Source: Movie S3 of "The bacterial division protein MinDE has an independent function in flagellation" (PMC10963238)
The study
The authors compare wild-type E. coli (MG1655), a strain lacking the min genes (Δmin, JS964), and Δmin cells given Min proteins back from plasmids, and ask whether the Min system has any bearing on movement and flagella.

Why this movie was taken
It is one of three live-cell movies, one per strain. By text and file order this one should be Δmin carrying a plasmid with minCDE; no strain is printed in the frames, so this is not fully certain. Cells were grown at 37 °C to A600 about 0.5, given 1 mM IPTG for 2 h at 60 rpm, and 2 µl was placed on a glass slide (Zeiss Cell Discoverer, 50× water lens). Single greyscale panel, apparently transmitted light without a fluorescent marker; cells appear with a dark and a bright side. The printed clock runs from 0 to 04:31.859 (min:sec.msec), about 2 s per distinct frame if evenly spaced. Scale bar 5 µm.

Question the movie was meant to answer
Do these cells change position or orientation over time, how much, and do all cells behave alike?

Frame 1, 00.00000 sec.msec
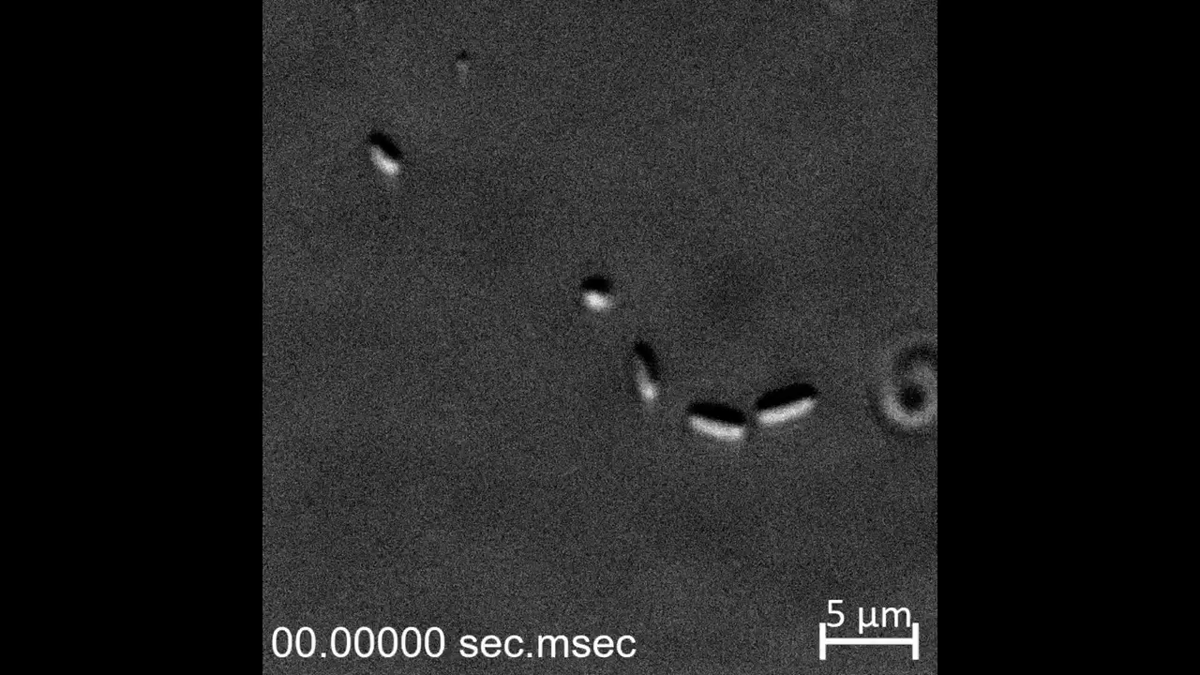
These are *E. coli* cells, probably Δmin bacteria given minCDE back on a plasmid. Normally MinD, bound to ATP, sits on the inner membrane and carries MinC, which blocks FtsZ assembly. MinE makes MinD hydrolyse its ATP and let go, so the proteins oscillate from pole to pole and division is confined to midcell. Without Min, cells are known to divide near the poles as well, giving minicells and long filaments. Swimming depends on separate machinery: motors driven by proton flow turn helical flagella, which bundle for runs and come apart for tumbles. The experiment asks whether restoring Min affects that movement; neither Min proteins nor flagella can be seen here.

At time zero, the clearly outlined rods are about 2–3 µm long with no filaments, as expected if division is fairly well placed, though five cells cannot prove rescue. Two rods lie nearly end to end at an angle, possibly recently separated sisters. The shortest body could be a small cell or a rod tilted out of the plane, and a much smaller speck could be a minicell or debris. The ringed object at the edge is probably a cell at another depth, and so perhaps free in the liquid. One frame cannot separate swimming, drifting and attached cells.

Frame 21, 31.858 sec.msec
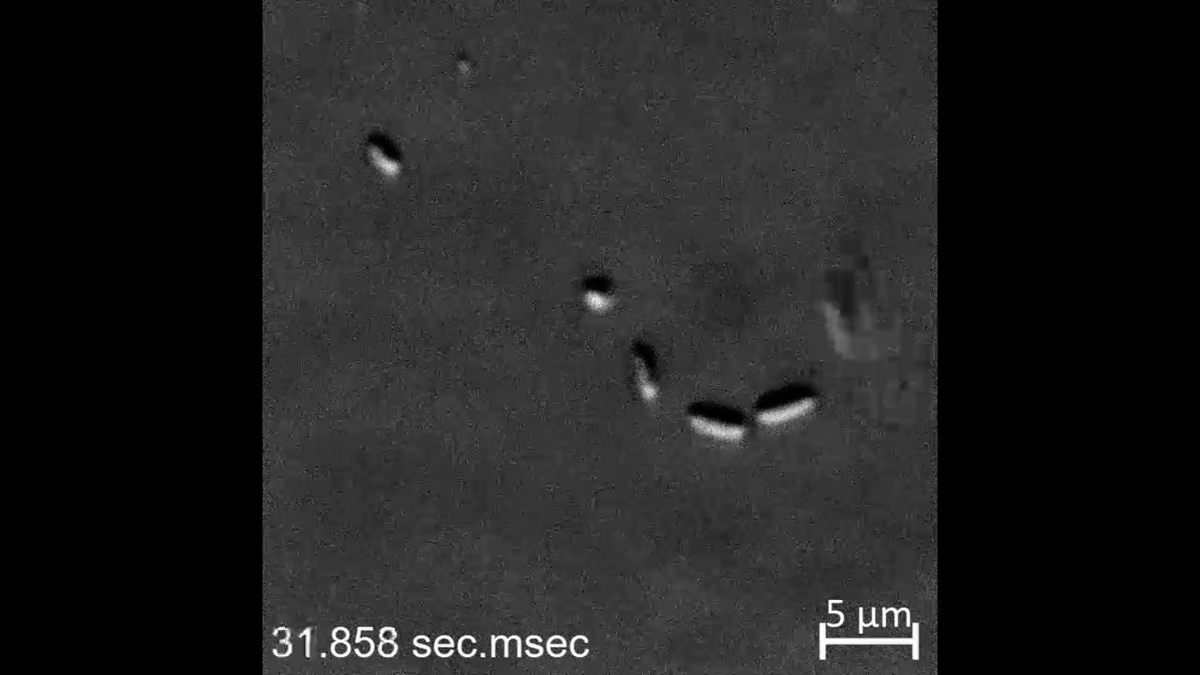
The population splits into two states: the five outlined cells stay bound, probably to the glass, while the out-of-focus cell moves freely in the liquid. That cell wanders within about 1-2 µm of its start for the first 12 s. It then travels inward and sideways, and by 28-32 s it lies about 4 µm to the side of the end-to-end pair's outer end, roughly 5-6 µm from its start. Compression breaks its image into blocks from about 14 to 26 s, so its route, speed and orientation in between are not known; its changing rings over the first 8 s suggest that it also changes depth or tilt.

Swimming *E. coli* typically run at 20–30 µm/s and would cross this field in under two seconds. Thermal diffusion alone can carry a cell this size several micrometres in half a minute, so this wandering does not require flagella, though weak or frequently interrupted swimming remains possible.

Diffusion should also jostle any loose rod, yet the five have the same positions and angles at 0, 8 and 32 s, so adhesion probably holds them at more than one point; a freely pivoting tethered cell would turn. Their stillness therefore doesn't show that their motors are off. The shortest body keeps its outline, so it is a small cell or a rod fixed upright.

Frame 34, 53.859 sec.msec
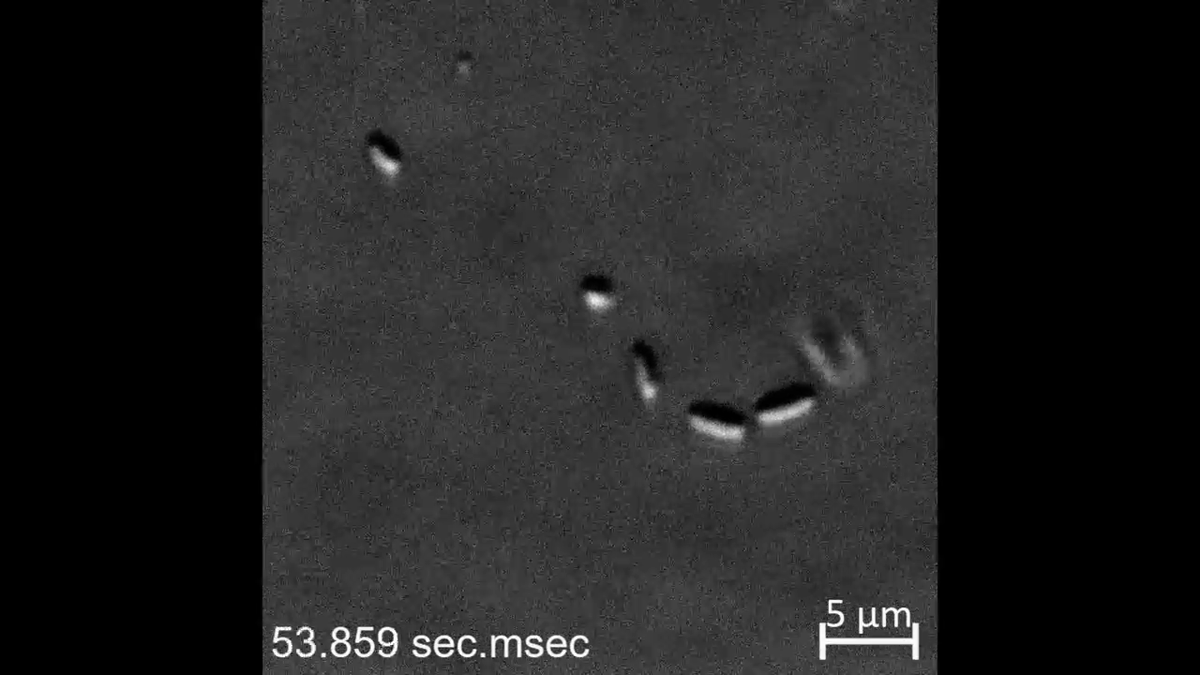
The free cell keeps wandering and turning in the liquid while the five bound cells hold their positions and angles. Over 22 s it ends only about 2–2.5 µm from where it was, a net 0.1 µm/s, toward the outer end of the end-to-end pair; on the way it strays outward by about 1 µm and comes back. No burst of speed resembles a run. Its long axis can now be followed: it swings from steep to nearly flat by about 42 s, lying roughly parallel with the inner member of the pair rather than the nearer one, and stays so until about 52 s before steepening by 54 s.

This turning back and forth is what rotational diffusion would produce. Thermal collisions should reorient a 2–3 µm rod by tens of degrees within seconds, so neither the turning nor the drift requires flagellar motors. Tumbles would also change direction, but here no runs separate the turns; weak propulsion is not excluded.

The cell remains blurred and ringed, so it has not settled into the plane of the bound cells. Its closeness to the pair is therefore probably only in projection, and no contact or attachment is shown.

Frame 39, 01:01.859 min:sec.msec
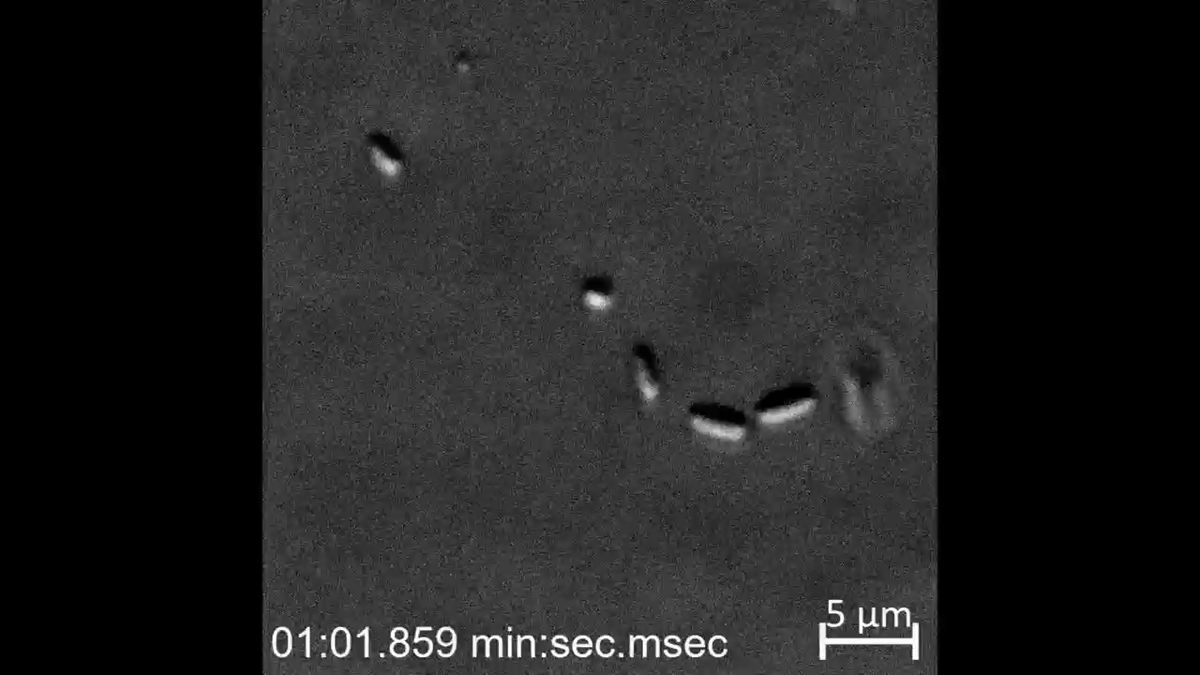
The free cell keeps wandering and turning, passing beyond the outer end of the end-to-end pair without being captured. That supports the earlier view that their closeness was only in projection. Its centre shifts about 2–2.5 µm in 8 s (0.3 µm/s), quicker than before. The steps run in broadly the same direction, but this is still within what diffusion allows a small rod, and too slow for an ordinary run.

Its axis flattens slightly by 56 s, then swings by roughly 50° to nearly upright by 58 s and stays steep. Rotational diffusion could produce such a turn in two seconds; a tumble cannot be excluded, but no run follows it. Broader, fainter rings by 62 s suggest that the cell has moved farther from the focal plane, probably through the liquid, or has tilted.

The five bound cells hold position and angle, so the two states persist. A faint round shadow near the pair has also kept its place since the start, so it does not behave like a second free cell; it is probably something fixed and far out of focus, or an optical background.

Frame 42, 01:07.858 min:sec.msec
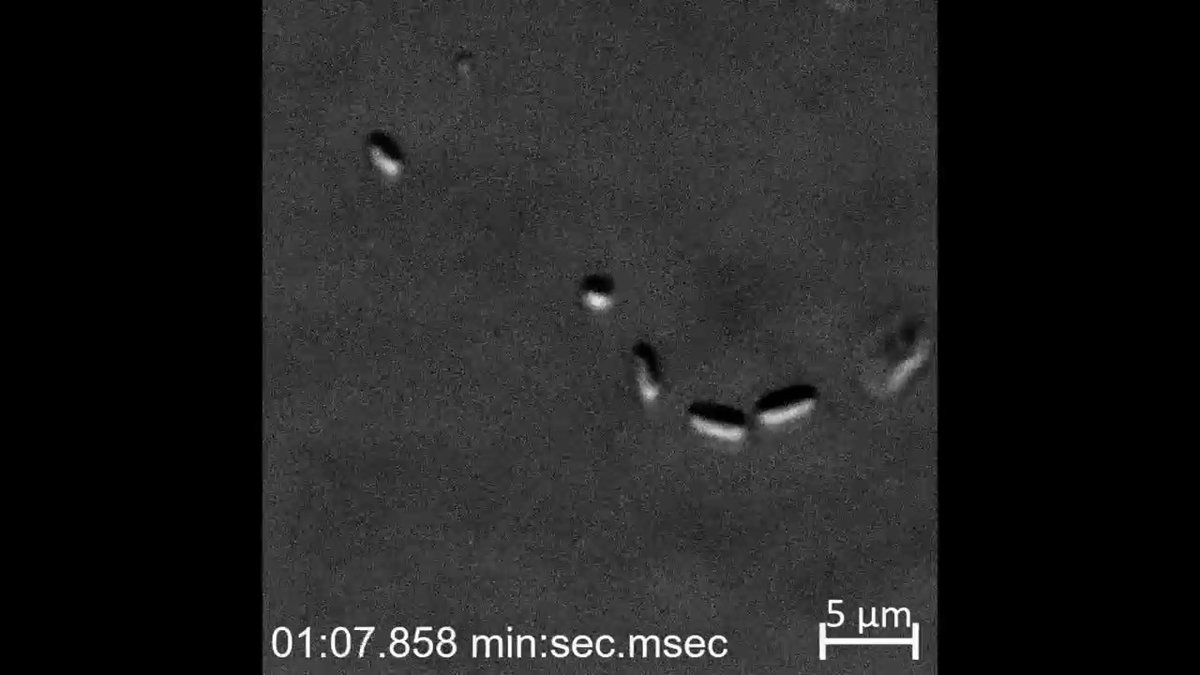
The free cell keeps turning and wandering in the liquid, moving outward from the end-to-end pair. Its axis swings through roughly 50° in six seconds, from nearly upright to a diagonal, without reversing between frames. Rotational diffusion can turn a small rod this far in that time, so the steady sense of turning alone does not reveal motor activity.

Its centre moves in uneven steps: about 1 µm outward and sideways by 64 s, very little by 66 s, then about 1.6 µm outward by 68 s (roughly 0.8 µm/s). This last is the fastest clear step so far, but it is close to the typical two-second diffusive step of a small rod in open water and far slower than a normal run. A weak propulsive push or a local flow remains possible. One flank becomes sharper as the rod turns, perhaps because it is nearer focus, though the contrast also depends on orientation.

The five bound cells do not shift with it, consistent with adhesion.

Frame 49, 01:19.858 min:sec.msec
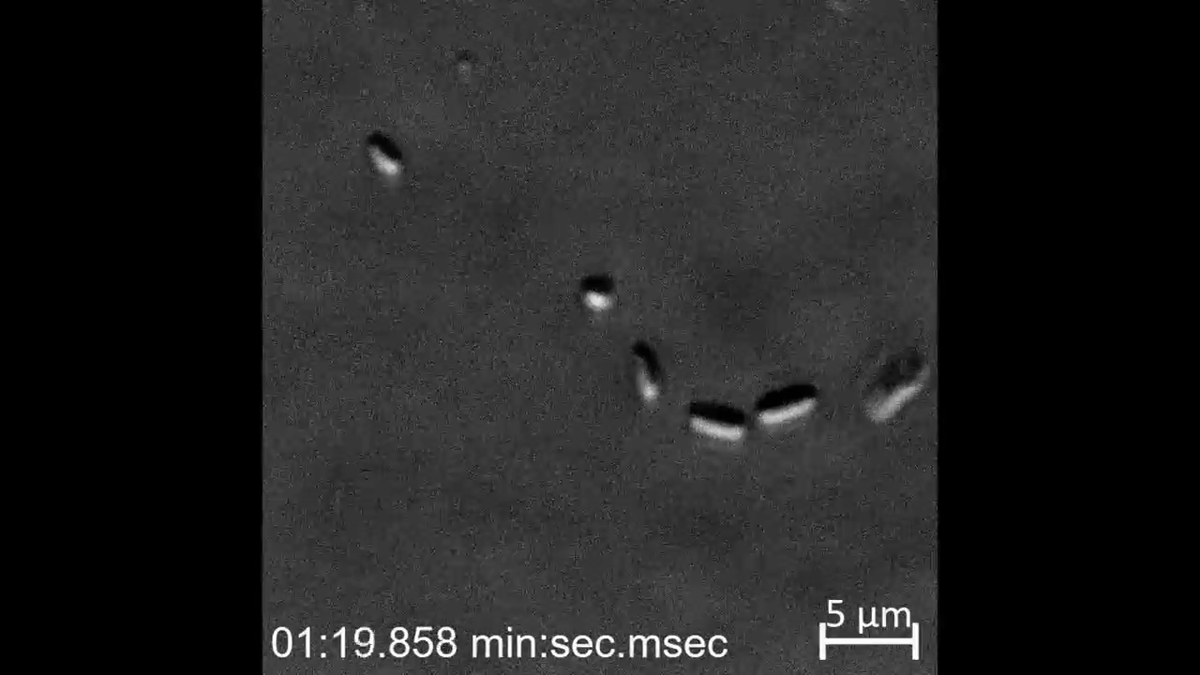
The free cell reverses direction, as an undirected random walk would. It first comes back about 2 µm toward the end-to-end pair, mainly between 70 and 72 s and more slowly until 76 s. It then moves about 1.8 µm outward and sideways by 80 s, ending less than 1.5 µm from where it began. This reversal weakens steady flow or sustained propulsion as explanations for its earlier outward drift. The largest two-second steps, about 1 µm, still fit diffusion, although weak, intermittent motor activity cannot be ruled out.

Its axis flattens, steepens by about 15° by 76 s, then flattens again, so the previous one-way rotation does not persist. Its flanks become clearer and its rings shrink, so it is probably nearer the bound cells' focal plane, perhaps lying flatter. Continued movement argues against firm attachment, and a gap remains even at its closest approach to the pair. The five bound cells stay fixed.

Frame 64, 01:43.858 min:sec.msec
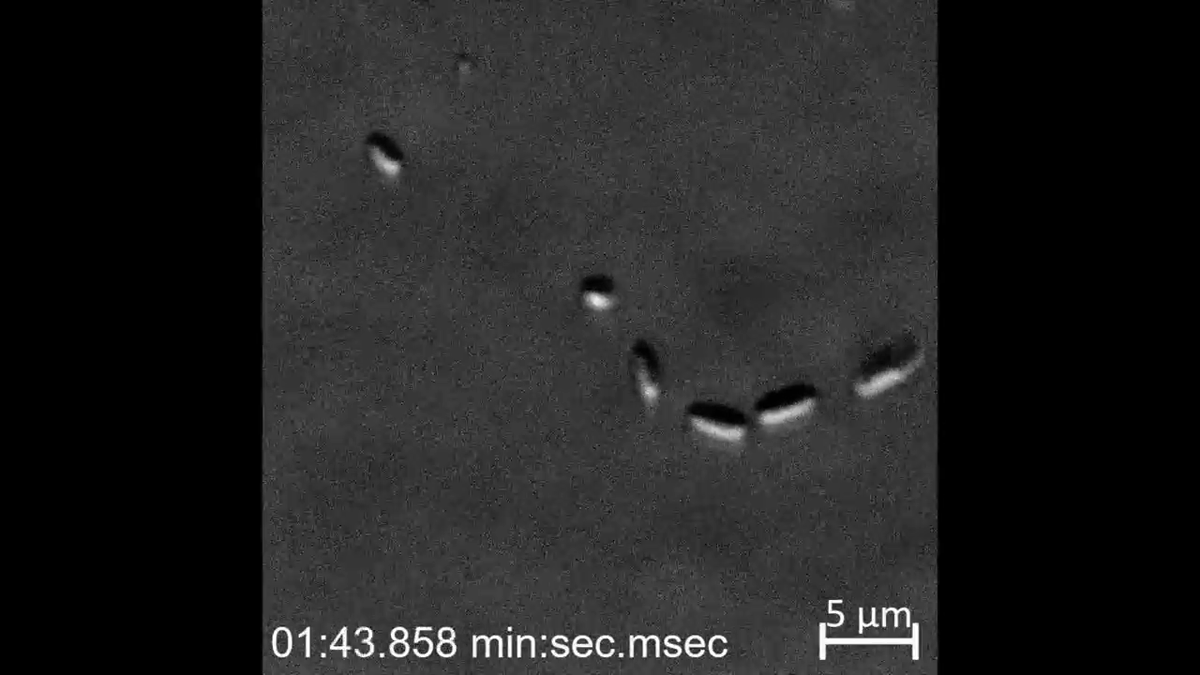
The free cell now stays almost in place while rocking, which suggests that something, perhaps the nearby glass, is slowing its motion. In the sampled moments its centre stays within about 1 µm, and it ends roughly 1 µm from where it was 24 s before, whereas unhindered diffusion would typically carry it about 5 µm. One random path could stay this close by chance, but drag near a wall or a weak, flexible tether would also shorten it.

Its axis steepens by about 20° by 88 s, swings back by about 35–40° by 100 s, then steepens slightly. Neither pole serves as a steady pivot, so firm attachment by one end is unlikely. At 96 s the rod looks nearly as crisp as the bound cells, so it has probably reached their depth, but it blurs again by 100 s. Its outer end is now the fainter one, perhaps because it is tilted.

Nothing resembles a run or the steady spin of a cell tethered by a working flagellum. The five bound cells stay fixed.

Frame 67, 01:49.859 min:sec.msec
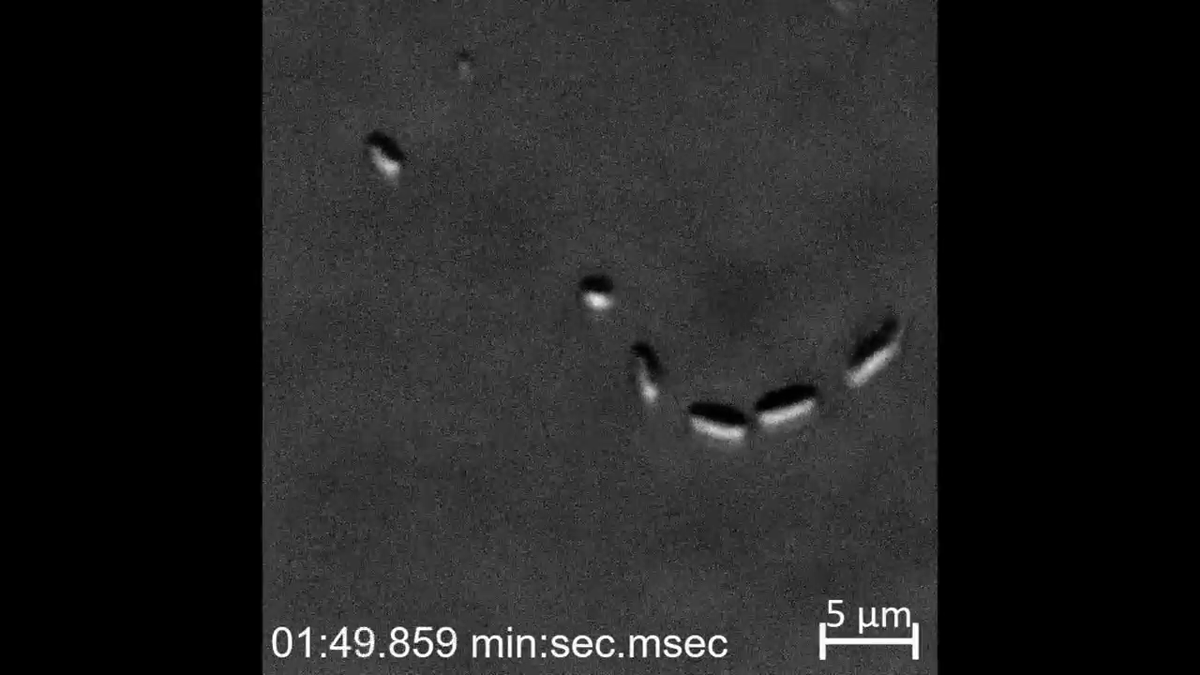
The free cell remains close to the bound cells' depth and moves sluggishly, which strengthens the case that the nearby glass is hindering it. Its centre shifts about 1 µm inward, in small uneven steps, while its axis steepens steadily by about 15° in 6 s. A loose rod of this size would typically diffuse 2–3 µm and turn several tens of degrees in that time, so both motions are modest, although one short path could be small by chance.

The previously faint outer end sharpens, so the rod has probably levelled out, bringing both poles near focus. That outer end sweeps roughly 1.5–2 µm, while the inner end shifts only about 0.5 µm. A loose hold near the inner pole could produce this uneven swing, but so could chance rotation combined with drift, and earlier neither pole acted as a pivot.

No run or sustained spin appears, so motor activity remains unproven. The five bound cells stay fixed.

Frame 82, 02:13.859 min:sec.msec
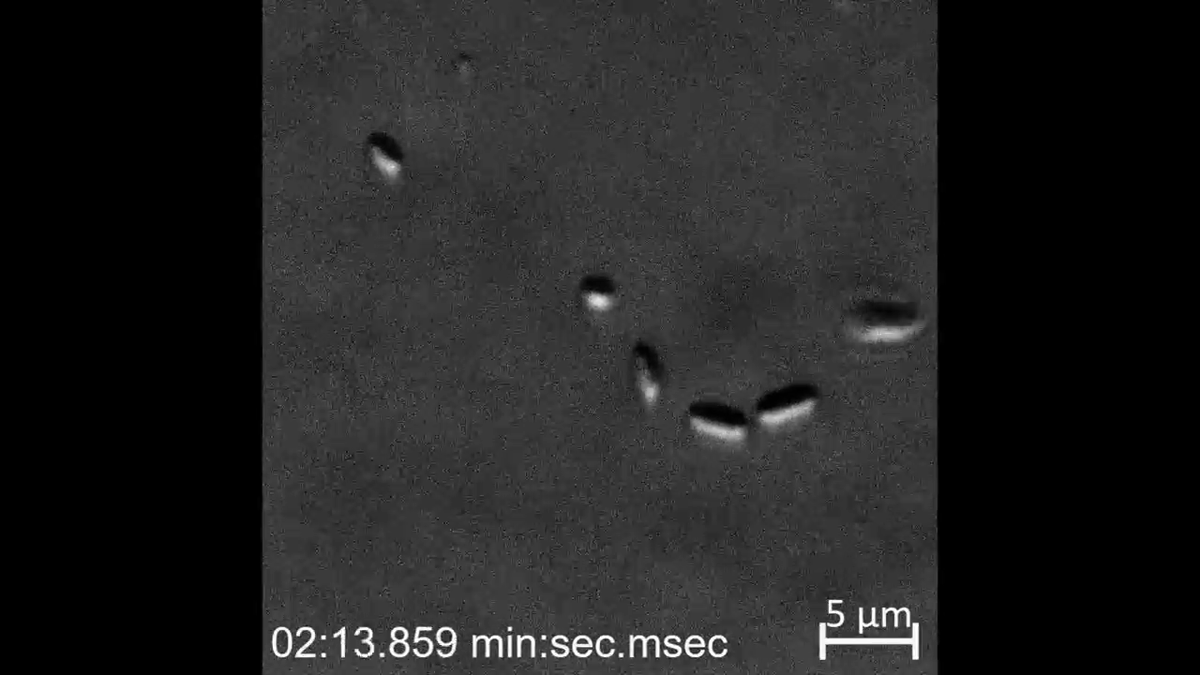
The free cell probably lifts away from the glass, which argues against the idea that it was settling into firm attachment. Apart from a brief blur at 116 s, it stays nearly as crisp as the bound cells until about 122 s. It then blurs and breaks into rings at 124–130 s, and partly sharpens by 134 s, as expected if its depth or tilt is fluctuating.

Its axis flattens by roughly 25° between 112 and 118 s, passes through horizontal to tip slightly the other way by 126 s, then comes partly back, as rotational diffusion could produce. Its centre moves about 1 µm outward and back by 118 s, then stays within about 1 µm until 126 s. The largest displacement, about 2 µm in the last 4 s, follows the blurring, so weaker wall drag is plausible. Net travel is still only about 2 µm in 24 s, so a loose tether remains possible.

No run or sustained spin appears, and the five bound cells stay fixed.

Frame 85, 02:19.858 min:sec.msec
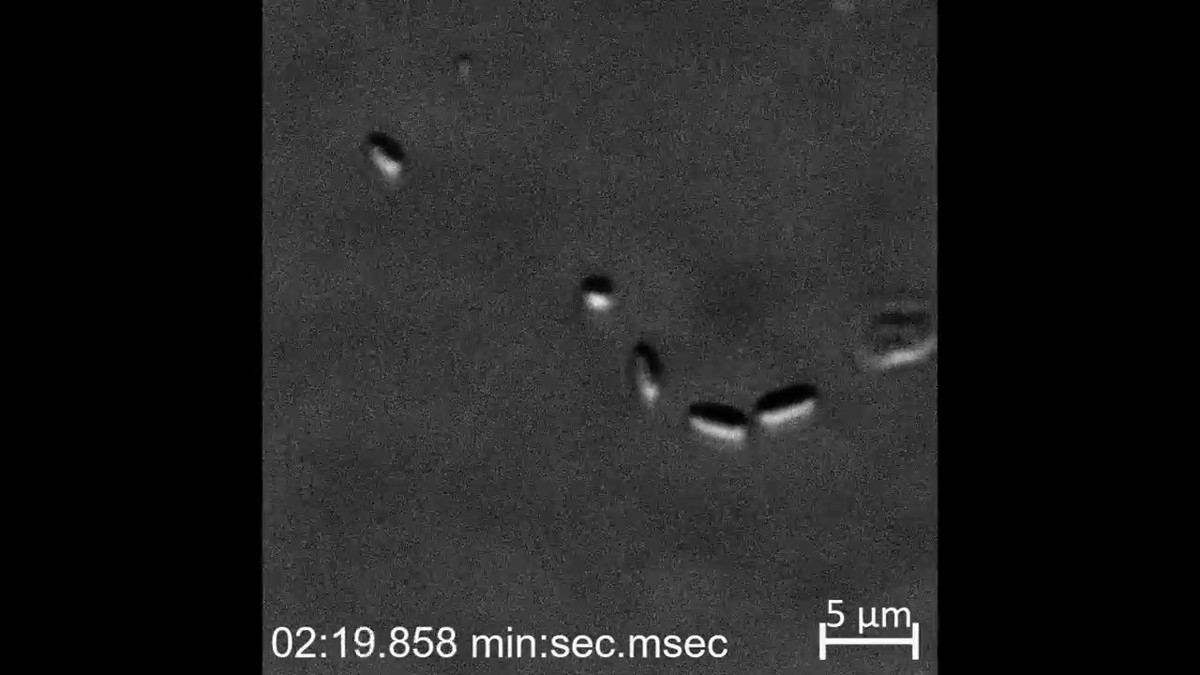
The free cell moves farther from the bound cells' plane, which supports the earlier reading that it is lifting off the glass. Its two flanks spread apart and fade into separate bands step by step over 6 s, as expected from increasing defocus, though tilt may contribute. If the bound cells mark the glass surface, only the liquid side is open to it. Diffusion alone can carry a small rod a micrometre or two in depth in this time.

Sideways, its centre shifts roughly 0.7–0.8 µm outward in each of the first two 2 s steps, then comes back slightly, for a net shift of a little over 1 µm; its outer end reaches the field edge, so this is approximate. Its axis tips by about 15°, levels, then tips again, which suggests thermal rocking rather than steady rotation.

The depth change makes a short, tight tether less likely, though a long, flexible one remains possible. No run appears, and the five bound cells stay fixed.

